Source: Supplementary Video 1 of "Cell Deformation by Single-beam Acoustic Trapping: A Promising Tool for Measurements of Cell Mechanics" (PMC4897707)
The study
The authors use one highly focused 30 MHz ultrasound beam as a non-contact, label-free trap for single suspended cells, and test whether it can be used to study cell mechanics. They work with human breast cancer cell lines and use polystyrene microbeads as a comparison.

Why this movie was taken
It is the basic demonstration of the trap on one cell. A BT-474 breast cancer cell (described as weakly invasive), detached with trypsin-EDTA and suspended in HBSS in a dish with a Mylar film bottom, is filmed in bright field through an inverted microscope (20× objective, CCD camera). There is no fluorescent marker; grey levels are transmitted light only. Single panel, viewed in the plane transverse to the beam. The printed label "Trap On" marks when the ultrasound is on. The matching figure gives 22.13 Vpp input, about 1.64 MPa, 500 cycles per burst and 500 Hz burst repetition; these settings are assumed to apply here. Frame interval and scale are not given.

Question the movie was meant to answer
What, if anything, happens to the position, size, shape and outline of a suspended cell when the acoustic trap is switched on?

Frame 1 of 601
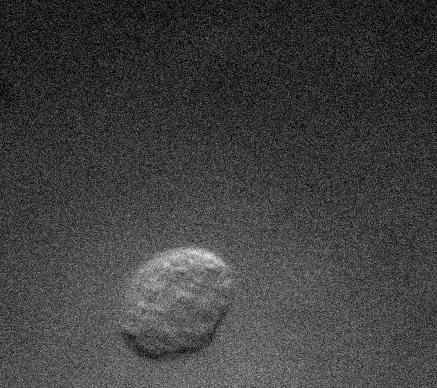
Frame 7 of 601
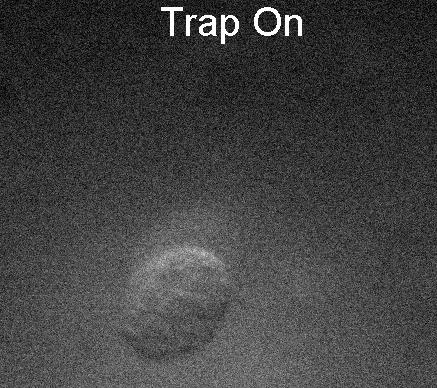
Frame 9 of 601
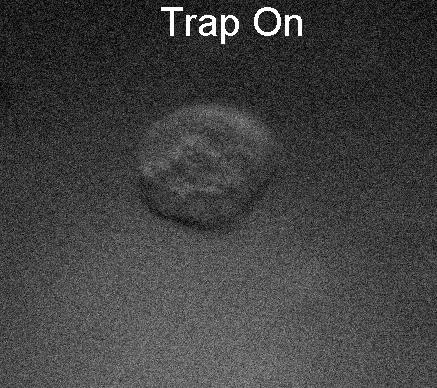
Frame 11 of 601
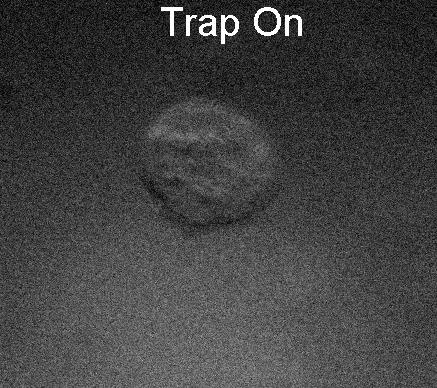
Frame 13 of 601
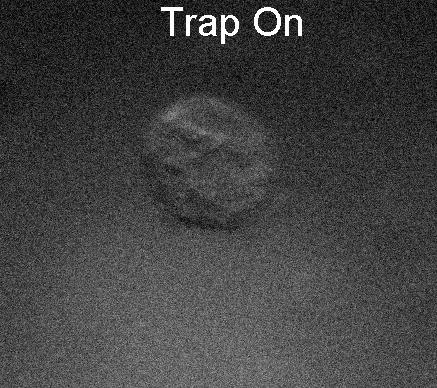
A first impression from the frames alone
Large two-axis broadening, mostly complete by the first sharp trapped frame and followed by a plateau. In the frames, the cell covers roughly 37% more area at frame 9 and about 50 to 60% more from frame 13, then no clear further widening to frame 601. Both axes lengthen and the area stays large through an ~85 degree in-plane turn, so in-plane orientation is not the cause. Inference: the beam flattens the cell along its axis, with a fast dominant response and a smaller rise over a few frames. Simple geometry for a sphere kept at constant volume: a diameter gain of about a quarter would need about a third less thickness and only about 9% more surface. Lipid bilayers are known to stretch only a few percent, so spare membrane would have to be used. Height is not seen, and a tumble of a cell first standing on end, or a height or focus change, remains possible.

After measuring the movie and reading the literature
Trapped cancer cell looks larger, as already published
In this one movie of one floating breast cancer cell, the outline becomes about 40% larger by the first sharp trapped frame and about 48% larger later, an enlargement the authors already report and draw, although the movie cannot tell a flattened cell from one that has turned over.

The test that mattered most did not favour the reader's explanation, so that comes first. A rigid ellipsoid can never show a short axis in one view longer than its long axis in another. Before trapping the long axis is about 129 pixels; in frames 9-15 the short axis is also about 129. The large first step is therefore just compatible with a flattish cell simply turning over. Only later does the short axis reach 134-136, 3-5% beyond the limit, a weak excess that blebs or tracing error could make. Cell height, trap-off and pressure steps cannot be tested in this movie.

The enlargement itself is real in 1 of 1 cell. The starting outline is 129 x 103 pixels. In frame 7 a dimmed image remains at the old place with a glow toward the trap. At frame 9 the area is +41%, at frames 11-15 +37 to +39%, and from frame 29 on it averages +48% with almost no slope. 'Fast step, then plateau' holds; '50-60% from frame 13' does not. The short axis gains 23-31%, the long axis 10-14%. Simulated blur and dimming change area by a few percent, 14% at worst. One bead in the other movie changed radius by 2%, but a sphere cannot control for a turn.

Flattening by the beam remains the favoured cause, at about 55%, mainly because the authors show area rising with pressure and more in a softer line. A turn is close behind at about 35%: the surface texture hardly matches across capture (0.41, against 0.33 for distant trapped frames), and the cell still rotates by about 60 degrees in frames 9-13. The thickness and spare-membrane arithmetic assumes a sphere of fixed volume and is untested.

None of the main finding is new. The paper states it with reference to this video, draws both contours of this cell in Fig 1b, proposes squeezing, sketches it in Fig 6, says a few seconds suffice, and mentions blebbing near 1.64 MPa. All six figures were viewed. Later trap studies report the same kind of gain, including 65.6% in one leukaemia example.

What is left is minor: a time course, unequal axes, and a caution that this example cell, with about ten times its line's mean gain at 1.22 MPa, may owe much of its first step to turning. A threshold response near the blebbing pressure is possible but unlikely to be shown by one cell.

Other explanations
1. Out-of-plane turn of an already flattened or oblong cell as the main cause of the early step (about 35%). For: the first-step axes satisfy the rigid-body limit almost exactly (129 vs 129 px); the short axis gains most; pre-trap texture matches frame 9 poorly (correlation 0.41, against 0.33 for distant trapped frames 9 and 301, and 0.94 for frames 1 and 5); the cell is still turning at frames 9-13. Against: later short axis is 3-5% over the limit; it needs a body of about 147 x 129 x 103 px or thinner that lay tilted beforehand; it would not explain the paper's pressure dependence. The round bead cannot test it. 2. Focus or contrast change as main cause (about 5%): simulated effect usually 5% or less, 14% at worst. The bead's own +4% area shows a small change of this kind may exist. 3. Swelling by water entry (about 5%): most of the gain is present at the first sharp frame with almost no later growth; not directly tested, and could add to the later few percent. 4. Protrusions inflating the outline: +41% at frame 9 precedes visible ones, and trimming them changes area by only 1-2%; it may matter for the later 3-5% short-axis excess.

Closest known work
Nearest: PMC4897707 (source, opened): same cell, same enlargement, same explanation; left over are only the time course, unequal axes and the rigid-turn check. PMC8433385 (passages opened): 50 MHz trap, suspended MDA-MB-231, MCF-7 and SKBR-3 cells, area grows with pressure up to 1.0 MPa; blebbed cells excluded. PMC6200731 (passages opened): 30 MHz trap on leukaemia cells, area rise up to 65.6% in one drug-resistant example, so this size of rise has precedent. PMC9046201 (passages opened): learned measurement of area change; notes that cells are not perfect spheres or ellipsoids, so area or height change ratios are uncertain measures. PMC7281163 (seen in search only, not opened): trap on/off classification of breast cancer cells.

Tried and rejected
Texture-energy thresholding fragmented after the contrast drop; replaced by polar edge tracing. A first combined robustness script returned nothing and was split into checks. Simple threshold sizing of the bead was noisy and clipped by the frame edge and label mask; replaced by lower-half ring radius. Bead radii in transit (frames 167-176, up to about 51 px) were not used because of the cut-off mask and possible motion blur. Ellipse angle was rejected for rotation because the trapped cell is nearly round. My first reading that growth of both axes argues strongly against a turn was withdrawn after the rigid-ellipsoid check. Searches on time course and on blebbing gave nothing closer.

